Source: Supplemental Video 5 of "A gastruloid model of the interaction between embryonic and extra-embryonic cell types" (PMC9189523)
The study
The authors aggregate mouse embryonic stem cells (mESCs) with extraembryonic endoderm (XEN) cells to make "XEN-enhanced gastruloids" (XEGs) and compare them with gastruloids made from mESCs only. Aggregates start from 200 cells (for XEGs, 150 mESCs and 50 XEN cells) and receive the WNT activator CHIR99021 from 48 to 72 h after seeding.

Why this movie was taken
It is one of several live recordings of a neural progenitor reporter. The text assigns Videos 3-5 to XEGs and 6-8 to gastruloids; the file has no caption or label, so the XEG identity rests on its number. The mESCs carry Sox1-GFP (green, reports SOX1 expression); the grey image appears to be transmitted light. No separate XEN marker is described for this recording. Single panel, single z-plane, widefield epifluorescence microscope, one frame every 40 min for 24 h, from 72 to 96 h after seeding, after the CHIR pulse. No scale bar or clock in the frames.

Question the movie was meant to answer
Does Sox1 reporter signal change over this day, where in the aggregate is it, and how are the reporter-positive cells and the aggregate's shape arranged over time?

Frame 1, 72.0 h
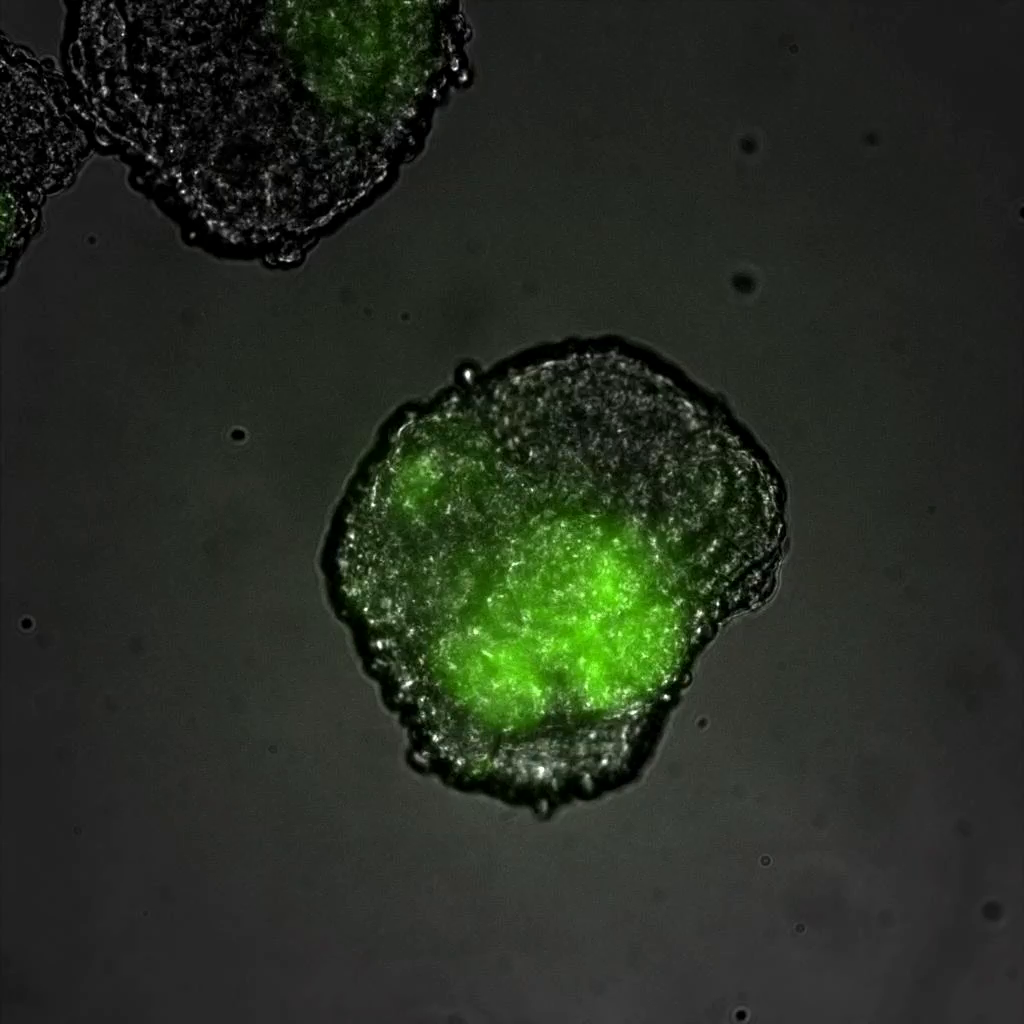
This is a small embryo model: mouse ES cells aggregated, probably with XEN cells given the video number, and just released from a day of WNT activation by CHIR. In gastruloids generally, that pulse pushes many cells toward a Brachyury-expressing, primitive-streak-like state, after which the aggregate breaks symmetry and elongates. XEN cells, related to primitive endoderm, can supply basement membrane and secreted signals, including WNT inhibitors, that could favour neural fate and epithelial order in nearby cells. Sox1-GFP reports which ES-derived cells have switched on this neural progenitor gene, so the coming day tests whether that population grows, moves or reorganises.

The aggregate is already patterned at the start. Reporter-positive cells form one large, off-centre domain reaching close to one flank, with a weaker patch near the opposite side, while much of the remaining tissue is dim or negative. The adjoining aggregates also carry localised signal. Sox1 expression therefore probably began before 72 h, though GFP persistence could also preserve earlier expression. The negative tissue could be XEN cells or non-neural ES derivatives; nothing here separates them. The body is compact but lobed, notched on one flank, without a clear elongation axis. Widefield blur prevents judging whether the domain is solid or encloses a lumen.

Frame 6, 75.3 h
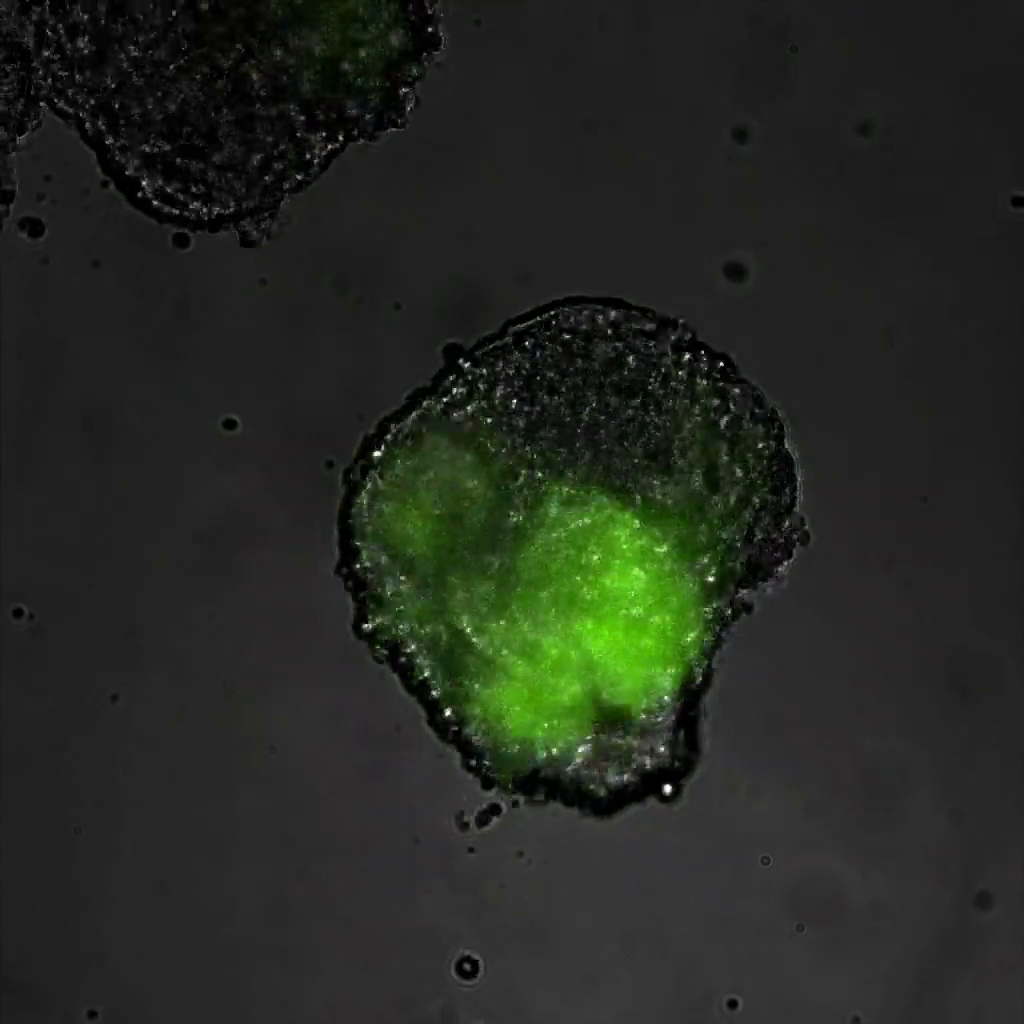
The Sox1-positive tissue holds together as one domain while the whole aggregate enlarges and lengthens modestly. The domain gains only about 6% in area, no more than the body as a whole (about 8%), and its brightness stays level, so general growth explains the change without many more cells turning Sox1 on. Individual cells cannot be followed to test this. The aggregate also turns by some 10-15 degrees, which carries the domain close to the surface on one side of the narrowing end and leaves the reporter-negative tissue there as a small cap beside a persistent cleft. The opposite, negative pole bulges outward, so non-neural tissue contributes to the longer outline.

The weaker patch becomes broader and more diffuse without catching up, and the neighbouring aggregate's signal fades as that aggregate shifts and its detail softens. Sox1 reporter is therefore not rising everywhere, although tissue rolling or leaving the focal plane could explain either change. The sharp border with negative tissue persists, suggesting that the populations mix little, possibly through differential adhesion. A few rounded bodies beside the narrow end are probably shed or dying cells.

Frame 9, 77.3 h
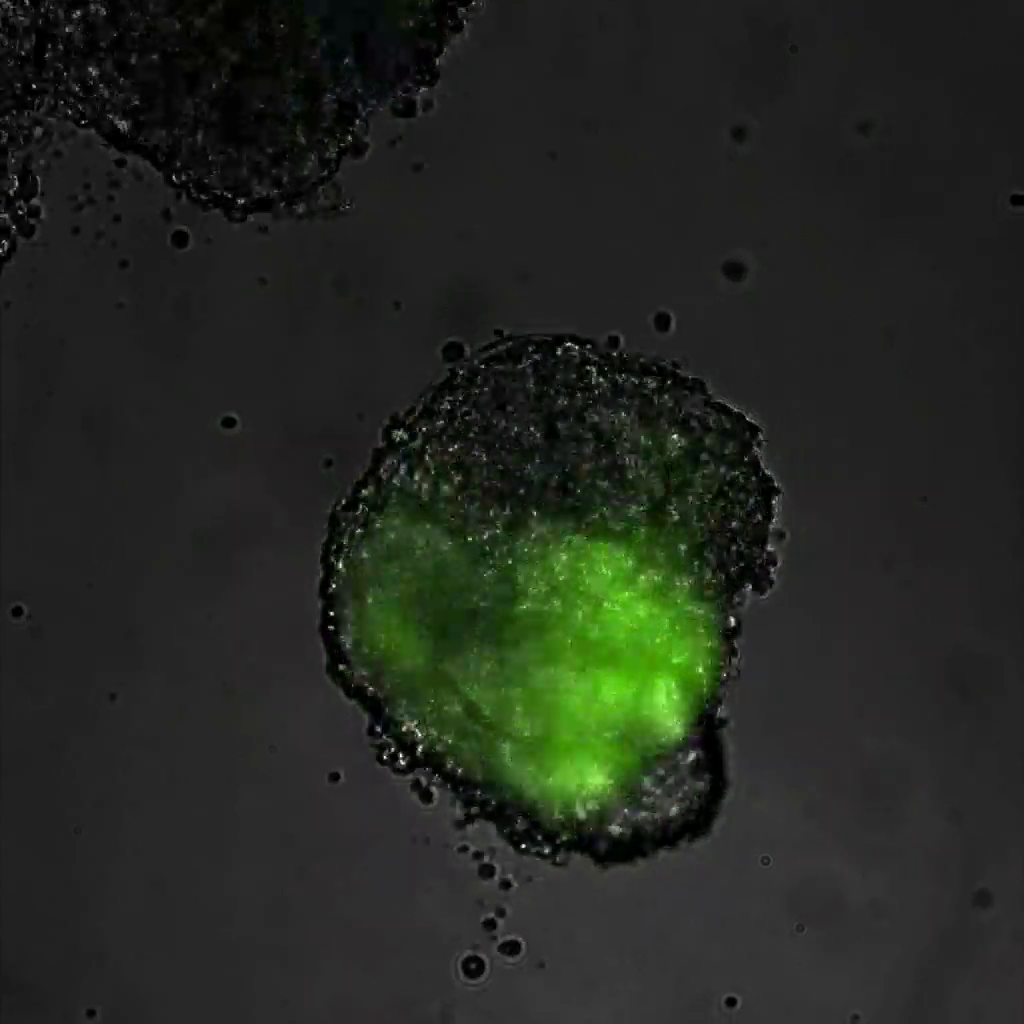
The Sox1-positive tissue is consolidating rather than expanding. The main domain keeps roughly the same area, but the indentation that divided it beside the negative cap fills in, leaving a smoother front with a few bright foci along it. Cells rounding up the boundary by cohesion and tension would produce this, though tissue turning through the focal plane could too. The cap persists as a distinct small lobe, so its cells are still not being converted or mixed in.

The weak patch shifts along its flank toward the narrow end and the cap moves the opposite way across it, which suggests that the whole aggregate is rolling slightly. Faint signal between the weak patch and the main domain may therefore be a changed view rather than new Sox1 expression. The outline is hardly longer, so the earlier lengthening has slowed.

Rounded bodies accumulate along the narrow end and its flank, probably dying or loosely attached cells being shed. The neighbour's reporter fades further, but it also moves.

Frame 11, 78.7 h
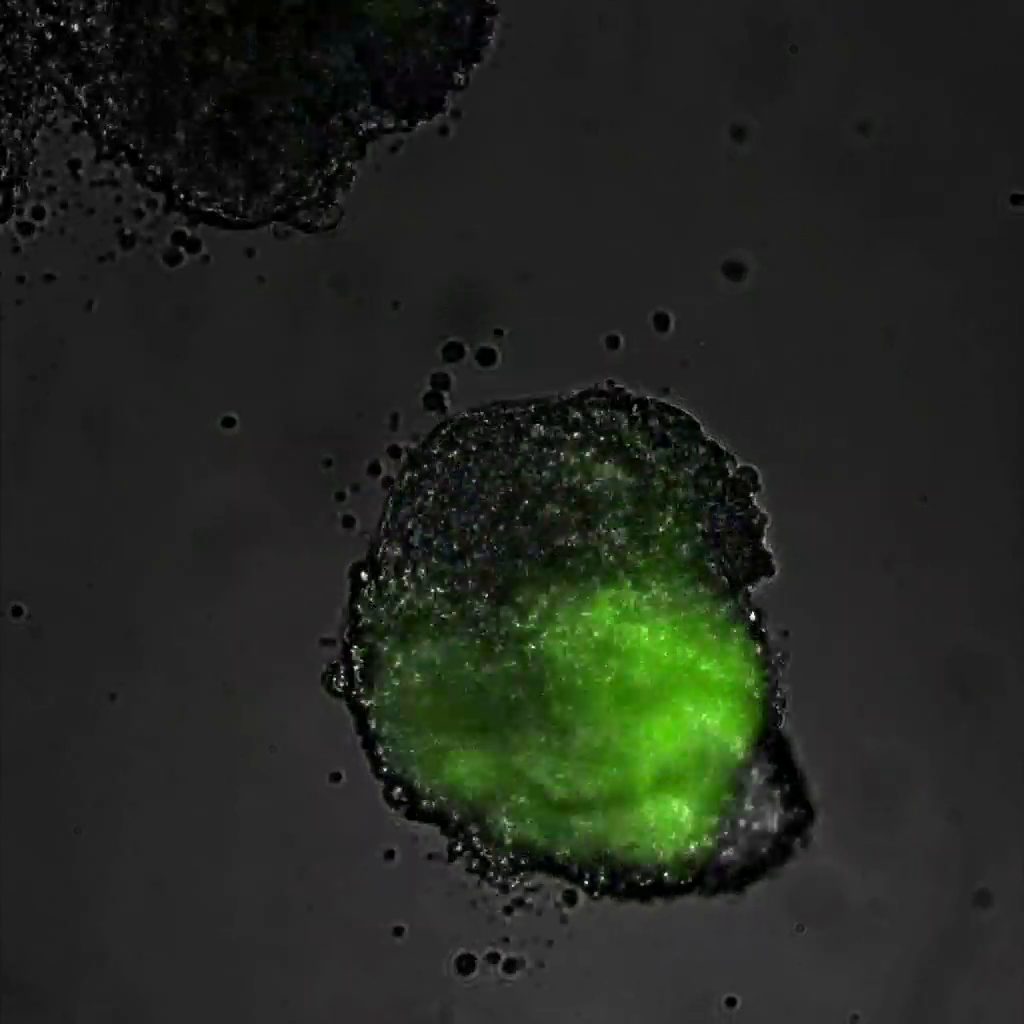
The aggregate is turning and drifting, mostly in the second half of the interval, and this accounts for much of the apparent redistribution of Sox1 reporter. The weak patch, the bright foci and the negative cap all travel the same way around the body, which strengthens the earlier rolling interpretation. Loose aggregates can be moved by medium flow or uneven contact with the well, so cell migration is not needed to explain it.

The cap also changes shape: its rounded end becomes a pointed lobe beside a deeper concavity. Local contraction, or segregation of less cohesive tissue, could produce this, although turning may expose a different profile. The lobe stays reporter-negative, so neural tissue is still not visibly spreading into it.

Signal now bridges the weak patch and main domain more continuously along the flank, with dimmer tissue inward. Out-of-focus overlap could explain this, so neither fusion nor a lumen is established. Rounded bodies lie beside the negative pole as it moves away, probably shed cells left behind.

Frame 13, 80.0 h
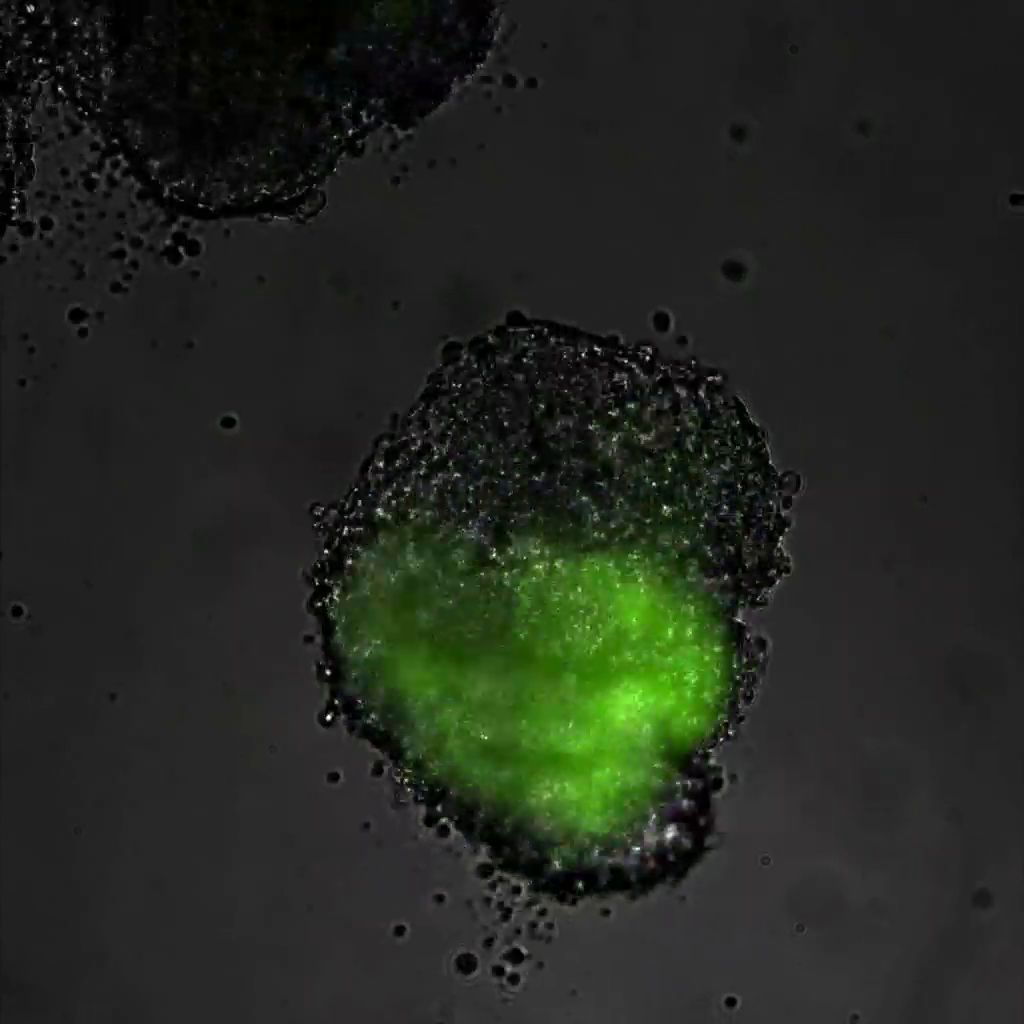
The aggregate turns back by about 18 degrees, more in the first half of the interval, reversing the rotation of the preceding hours. This realigns its long axis and brings the negative cap back under the narrow end, so most of the apparent outward movement of the large negative pole is turning and drift. The longest dimension rises by only about 4%, which leaves room for modest growth or rearrangement but does not show a renewed burst of elongation. A loose body nudged to and fro by the medium or the well would reverse like this; directed cell migration need not be involved.

The Sox1-positive tissue now spans nearly the full width and tapers toward the narrow end. Its area grows by about 14% while its mean brightness falls slightly and the total reporter hardly changes. The weak side, brighter where it joins the main domain but still dimmer than it, is therefore probably spreading, overlapping or coming into focus as much as expressing more Sox1. The front facing the negative pole is straighter, and a notch persists where it meets one flank, consistent with cohesive, poorly mixing tissues.

The cap loses its point and lies as a blunt, negative lobe against the narrow end, which weakens the idea of progressive local contraction. More rounded cells line both flanks, suggesting continued loosening or shedding.

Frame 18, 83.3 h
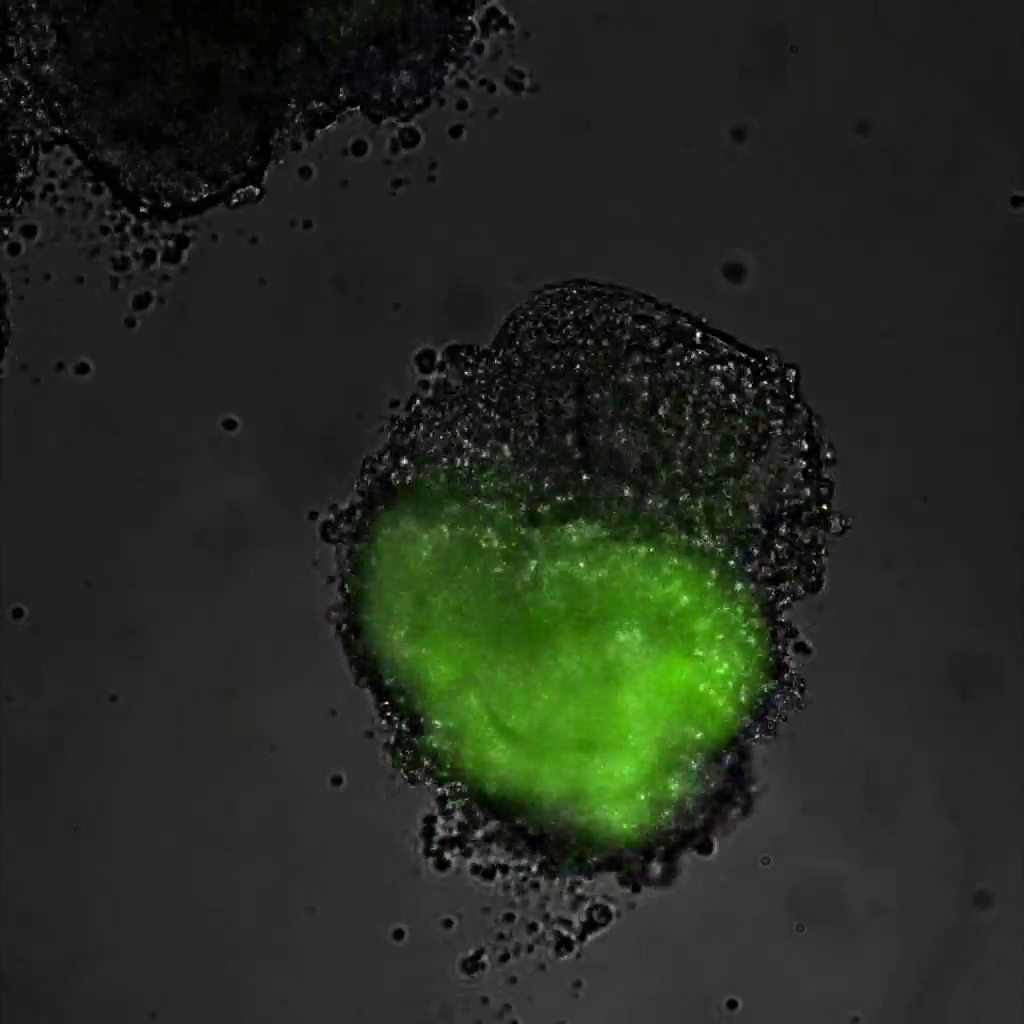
The Sox1-positive tissue is becoming one continuous, more evenly expressing domain, and total reporter begins to climb, by about a quarter over these three hours. The formerly weak side brightens gradually, from roughly 65% to 77% of the main side's intensity, while the aggregate keeps nearly the same orientation until a late turn and sideways drift. Rising Sox1 expression or GFP accumulation, with some proliferation, is therefore more plausible than rolling alone, though thickness and focus still affect the signal. The domain enlarges by about a third and its margin rounds, as expected for cohesive tissue; a shallow indentation still marks where its two parts meet. A short curved line inside it late on could be a fold or cleft, but one plane cannot establish a lumen.

The negative pole stays distinct and, mainly after 82 h, pushes out a smooth-edged dome beside a rougher shoulder. Smooth edges could mean a tighter, more epithelial surface there, or a newly exposed profile. At the narrow end, the negative cap flattens into a thin rim as rounded cells accumulate outside, probably through shedding or displacement. Overall length increases only slightly.

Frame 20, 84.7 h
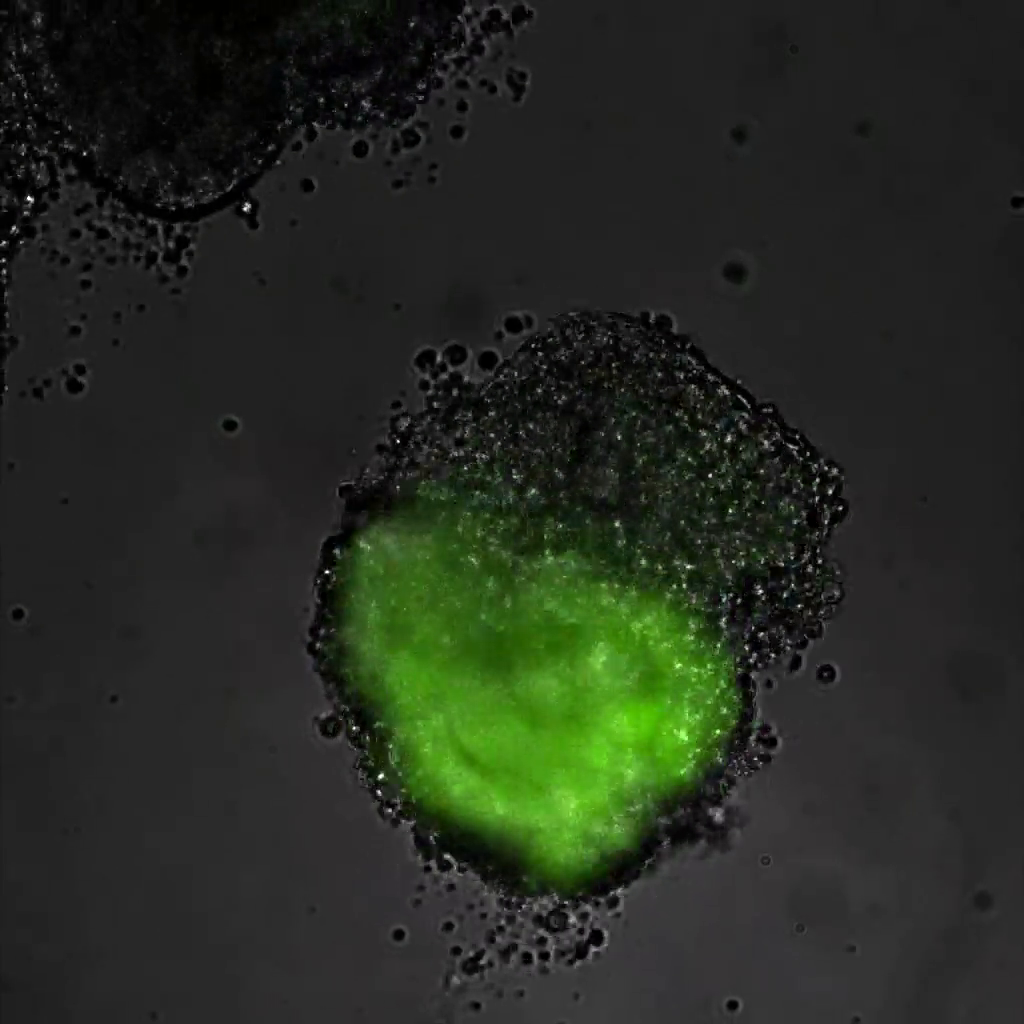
The Sox1-positive tissue keeps gaining reporter and takes over the narrow end, giving it a point. Total signal rises by about a tenth in 80 minutes, again with the formerly weak side gaining on the main side, so expression or GFP accumulation is still spreading through the domain. The whole aggregate turns by about 8 degrees and drifts toward the narrow end, but the tip of the domain advances further than the bright foci inside it and nearly reaches the surface. The reporter-negative cap, already a thin rim, is now little more than a dark margin with loose clumps beside it. Its cells have probably been displaced or shed, though turning could hide some of them. Overall length hardly changes, so this looks more like local reshaping than elongation.

The curved line inside the domain stays visible throughout, moves with the surrounding tissue and becomes slightly longer and clearer. That makes a real fold, cleft or slit-like cavity more likely, but a lumen still cannot be confirmed.

The negative pole keeps a smooth contour along part of its edge, while rounded cells gather along the rest, so an epithelial-like surface there, if real, is only partial. The notch where the two tissues meet on one flank persists, and the front between them is still distinct, although faint signal blurs it.

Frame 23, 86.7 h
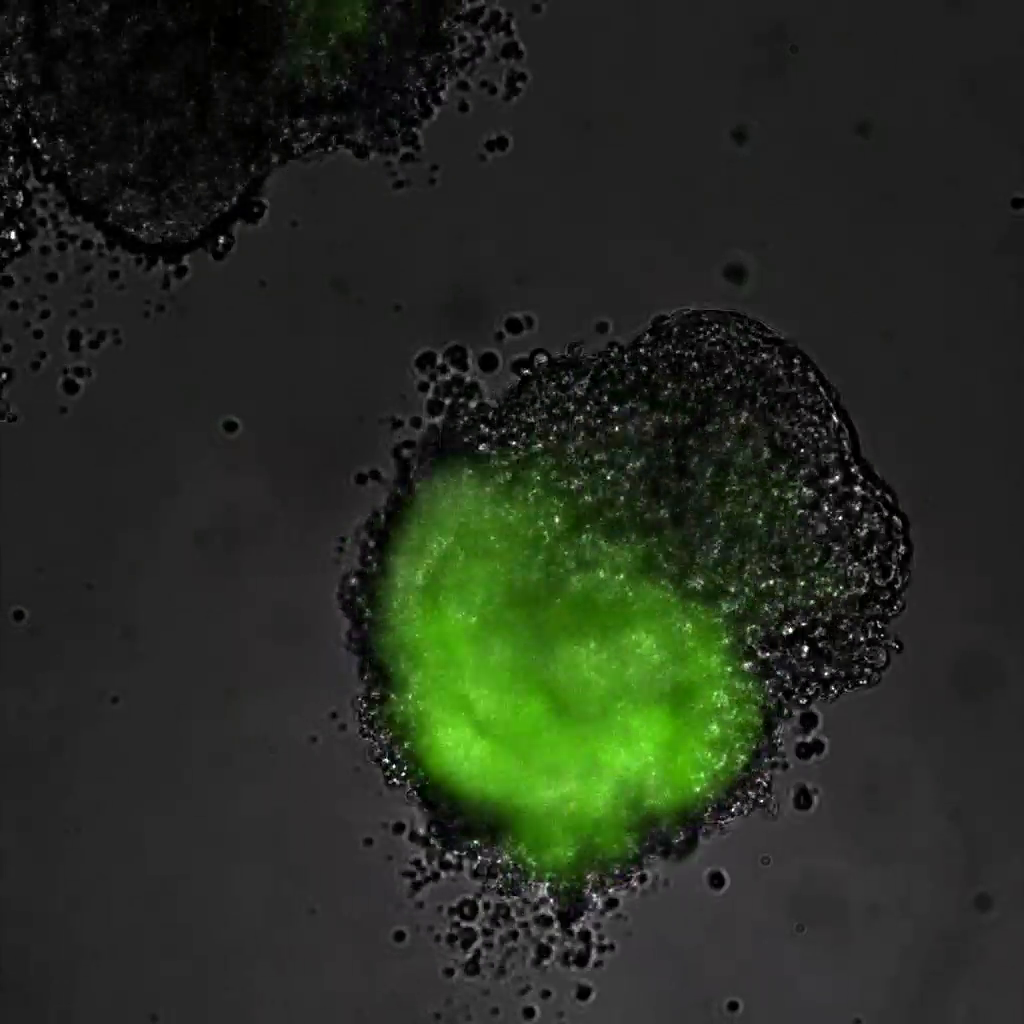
The formerly weak side of the Sox1-positive tissue catches up with the original domain: measured relative to the turning body, the two sides are equally bright by 86.7 h, and total reporter rises by about 13%. Because the original side stays at much the same level, Sox1 expression or GFP accumulation seems to be rising mainly on this one flank, though out-of-plane rolling could bring thicker tissue into view. A brighter band now curves along that outer flank and around the narrow end, partly enclosing a dimmer interior, clearest from 86.0 h. Stronger peripheral expression or a folded cell layer seen obliquely could produce it. The earlier curved line blurs into a broader, dim crease, so focus or tilt may be changing and a lumen remains unproven. A faint dim spot also appears on the original side from about 85.3 h.

The negative pole swings and bulges sideways, fastest at first, while the narrow tip stays nearly in place. Turning explains much of this, because the neural tissue rotates the same way by about 12 degrees, but the wider pole and deeper flank notch suggest some reshaping too. The pole's smooth edge becomes longer. The tip narrows to a nub among loose cells, with no further advance. The neighbour regains faint reporter as it shifts, which suggests its earlier fading was at least partly positional.

